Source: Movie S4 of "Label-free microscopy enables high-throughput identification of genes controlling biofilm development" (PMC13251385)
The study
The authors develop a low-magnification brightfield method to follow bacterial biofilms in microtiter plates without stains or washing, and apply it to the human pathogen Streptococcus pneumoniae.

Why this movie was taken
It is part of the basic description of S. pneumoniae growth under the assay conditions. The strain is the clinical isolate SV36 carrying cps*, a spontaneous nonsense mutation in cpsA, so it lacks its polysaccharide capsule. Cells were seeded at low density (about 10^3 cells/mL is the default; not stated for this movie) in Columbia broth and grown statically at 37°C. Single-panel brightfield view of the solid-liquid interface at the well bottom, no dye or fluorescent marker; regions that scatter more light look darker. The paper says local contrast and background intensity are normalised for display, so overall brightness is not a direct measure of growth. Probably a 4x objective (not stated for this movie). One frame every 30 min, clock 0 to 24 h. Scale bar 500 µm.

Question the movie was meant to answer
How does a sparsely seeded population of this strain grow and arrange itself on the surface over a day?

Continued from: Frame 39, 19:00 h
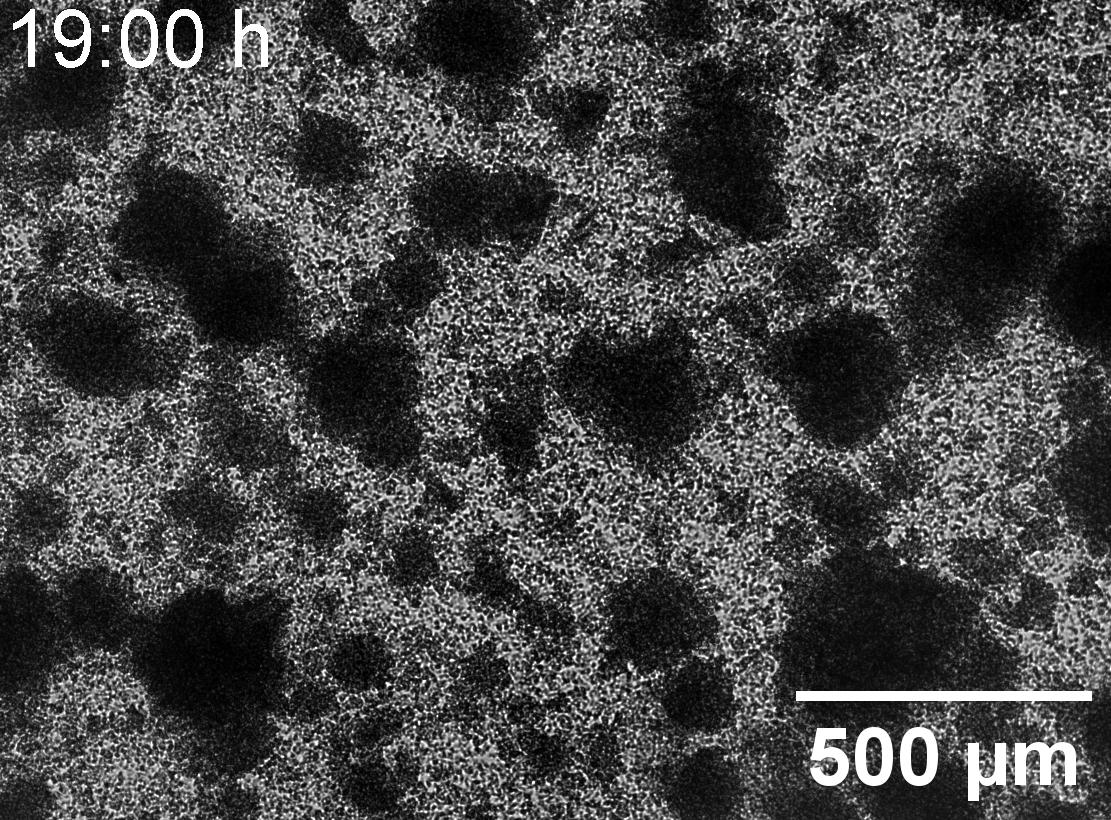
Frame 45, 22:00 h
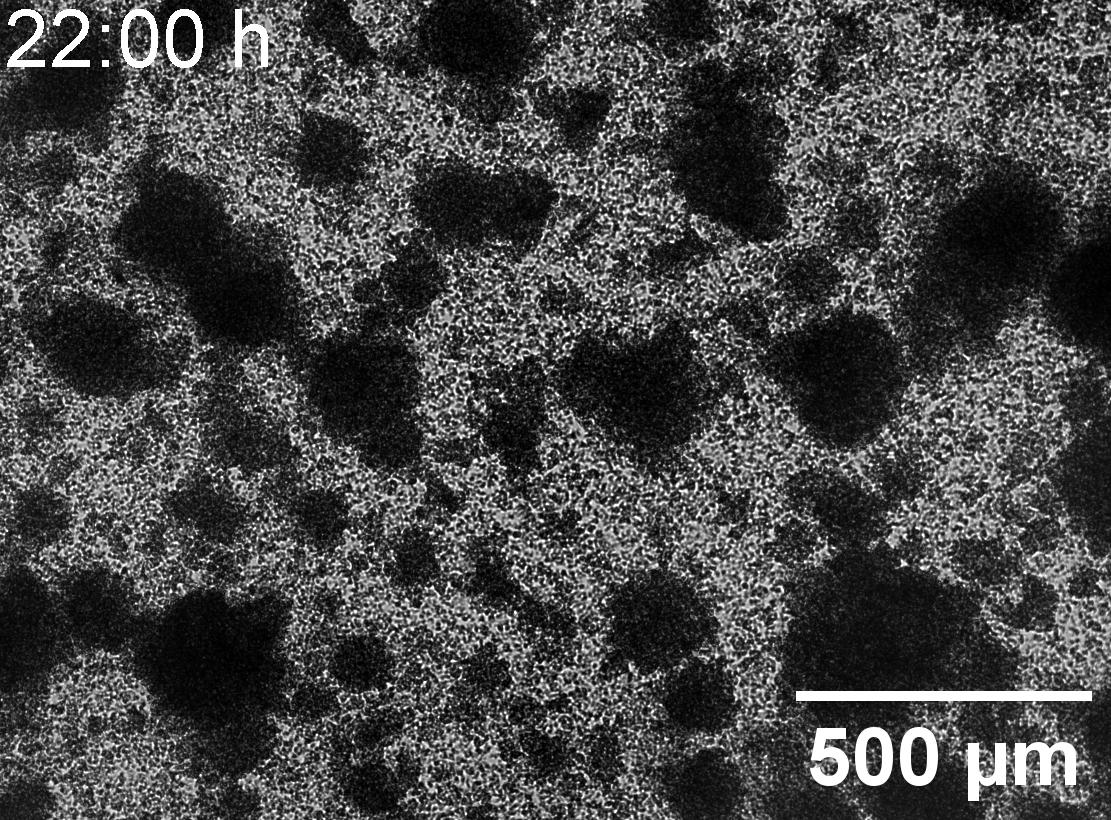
The biofilm remains arrested: from 19:00 to 22:00 the mounds keep their positions and lobed footprints, and no new clump arrives. The same clear gaps persist in the carpet, so settling adds nothing visible and adhesion still holds the cells in place.

The one slow trend is at the edges. Mound margins become steadily sharper, by about a tenth, and the dim fringe around several large mounds narrows by a few micrometres while their dense cores hold; several small clusters also stand out a little better from the carpet. This continues the crisper edges I put down to focus variation at 19:00. The carpet's fine grain has not sharpened with them, as a focus drift should make it do, so a real change is now more plausible. Cells suspended or loosely held above the floor may be settling or lysing, so that less scattering veils the mound edges, or the edges may be compacting. No hole opens and no dense core shrinks clearly, so any LytA lysis has not dismantled the structure, although dead cells that stay intact would look the same here.

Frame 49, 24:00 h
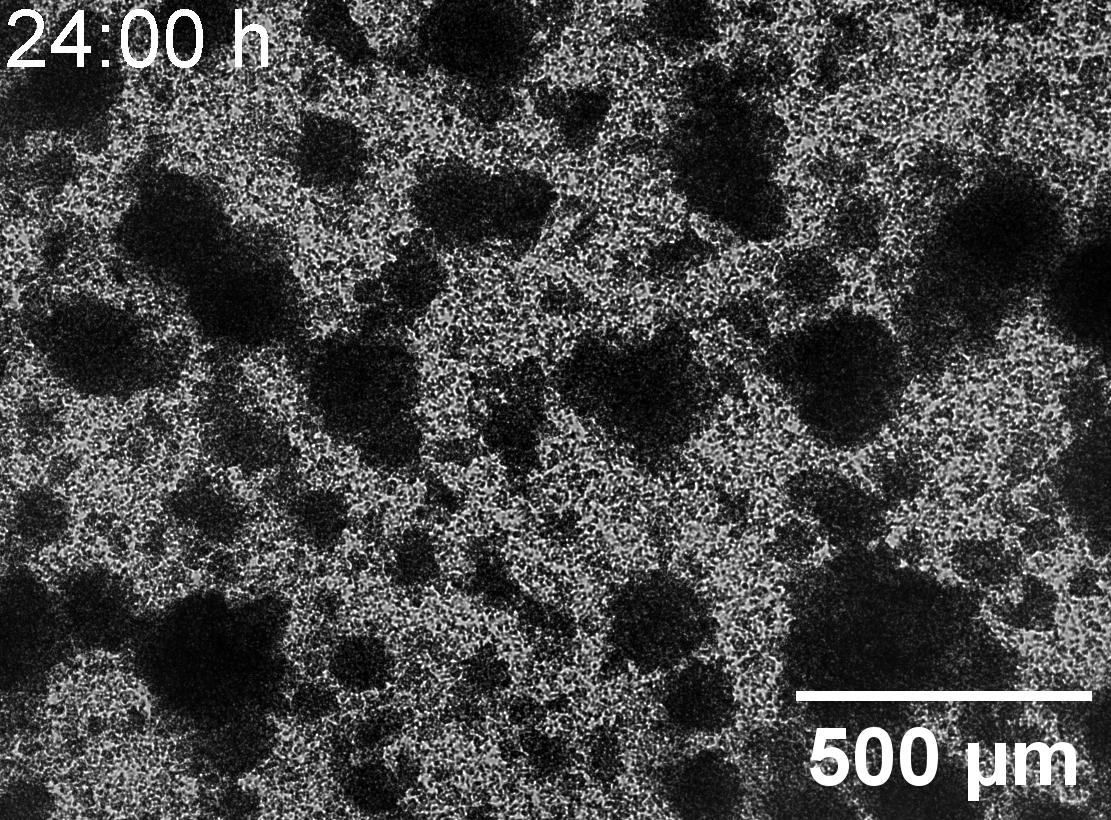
The biofilm ends the day arrested, with only its fringes still changing. From 22:00 to 24:00 the mounds keep their positions and lobes, the grain pattern of the carpet persists, and no clump arrives or leaves. Mound margins go on sharpening at about the same slow pace, again without sharper carpet grain. Since 16:00 the dim outer fringe of many large mounds has drawn in, leaving them about 7-20 µm narrower, while dense cores change less and small mounds hardly at all. This probably means that loosely held overlying cells are settling, compacting or lysing, but brightfield cannot say which. The structure itself has held for about eleven hours since spreading nearly stopped, so adhesion outlasts growth. Any LytA lysis has not opened holes, although how many cells are still alive cannot be seen.

Over the day, this capsule-deficient population therefore built discrete mounds, enlarged and merged them where they sat, then filled much of the floor between them with a thinner carpet. Clumps established in the first few hours became the largest mounds, probably because they had the most generations before acid and nutrient depletion halted growth. Since some clumps arrived ready-made and neighbours fused, mounds cannot be counted as founders or assumed to be clonal.

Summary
This unencapsulated pneumococcus has no motility, so it builds its biofilm by division, adhesion, shedding and settling. The floor shows no bacterial structure at 0 h. Small grains settle from 0:30, and by 2-3 h at least six are already enlarging in place; they become granular microcolonies by 6 h, doubling in area about every 45 min. Most other early grains stay inert. Further clumps arrive ready-made, at 3:30, 4:30 and 6:30, then grow where they land. From 6 to 10:30 h colonies expand without visible slowing, lose visible grain as they probably stack in layers, and fuse with neighbours while their centres barely move. Loose grains collect beside many large colonies and are later engulfed.

New grains appear on open floor at a rate that roughly doubles hourly from 6:30 to 9:30. They cover about a fifth of the floor between mounds by 10:00 and most of it by 13:00, probably by settling as well as local division. Mound spread brakes after 10:30 and nearly stops by 13 h; carpet filling nearly stops by about 14:30. Acid and nutrient depletion probably impose this arrest, though neither was measured. The structure then persists to 24 h without visible holes or collapse, while the dim fringes of large mounds slowly clear from about 16 h.

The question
The population arranges itself as scattered microcolonies that become dense mounds, then adds a thinner carpet between them; it does not become a uniform lawn. The movie answers this clearly for surface arrangement and timing: 6 and 8:30 h show separate colonies, 10 h shows fusion, 13 h the carpet, and 16-24 h a nearly stable end state. It answers growth only partly. Height, suspended cells and viability are unseen, normalised contrast cannot report biomass, and single founders are too small to follow. The paper's movie of another unencapsulated strain, D39Δcps, shows the same order (colonies, carpet, arrest without collapse), with more ragged colonies. Without an encapsulated control, neither shows that capsule loss causes the pattern.

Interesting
1. Some colonies begin as ready-made clumps, similar in size to colonies already growing in place. They probably grew elsewhere or in suspension, so mounds could have mixed ancestry. I am confident of the arrivals, less so of their origin. Mixing two fluorescently tagged, otherwise identical strains and imaging the broth would separate clonal clumps from mixed aggregates.

2. Weak flow near the floor probably shapes the pattern. One compact body drifts about 0.6 mm between 2:30 and 6:00 until it lodges against a colony, a second drifts in nearly the same direction, and loose grains later lie mainly on broadly that side of many colonies. I am confident of the drift and the bias, moderately of the link. Tracer beads, plate rotation and a stage kept still would test it. Release of separated daughters may also feed the carpet: in the paper's D39ΔcpsΔlytB movie, lacking the enzyme that separates daughter cells (PMC4633669), large floor gaps between mounds stay nearly clear to 24 h, although strain background and magnification differ.

3. The biofilm survives about eleven hours after spreading nearly stops, without the visible collapse that LytA lysis might bring. Stationary-phase autolysis varies with strain and is less pronounced in rich media (PMC12029793), so lysis may be limited. Alternatively, released DNA may bind the remains: DNase thins biofilms of other pneumococcal isolates (PMC2600794). The slowly clearing fringes could be lysis, settling or compaction. Persistence is clear; the explanation is open. Live/dead staining, DNase treatment and a lytA mutant would distinguish these, alongside pH measurements.

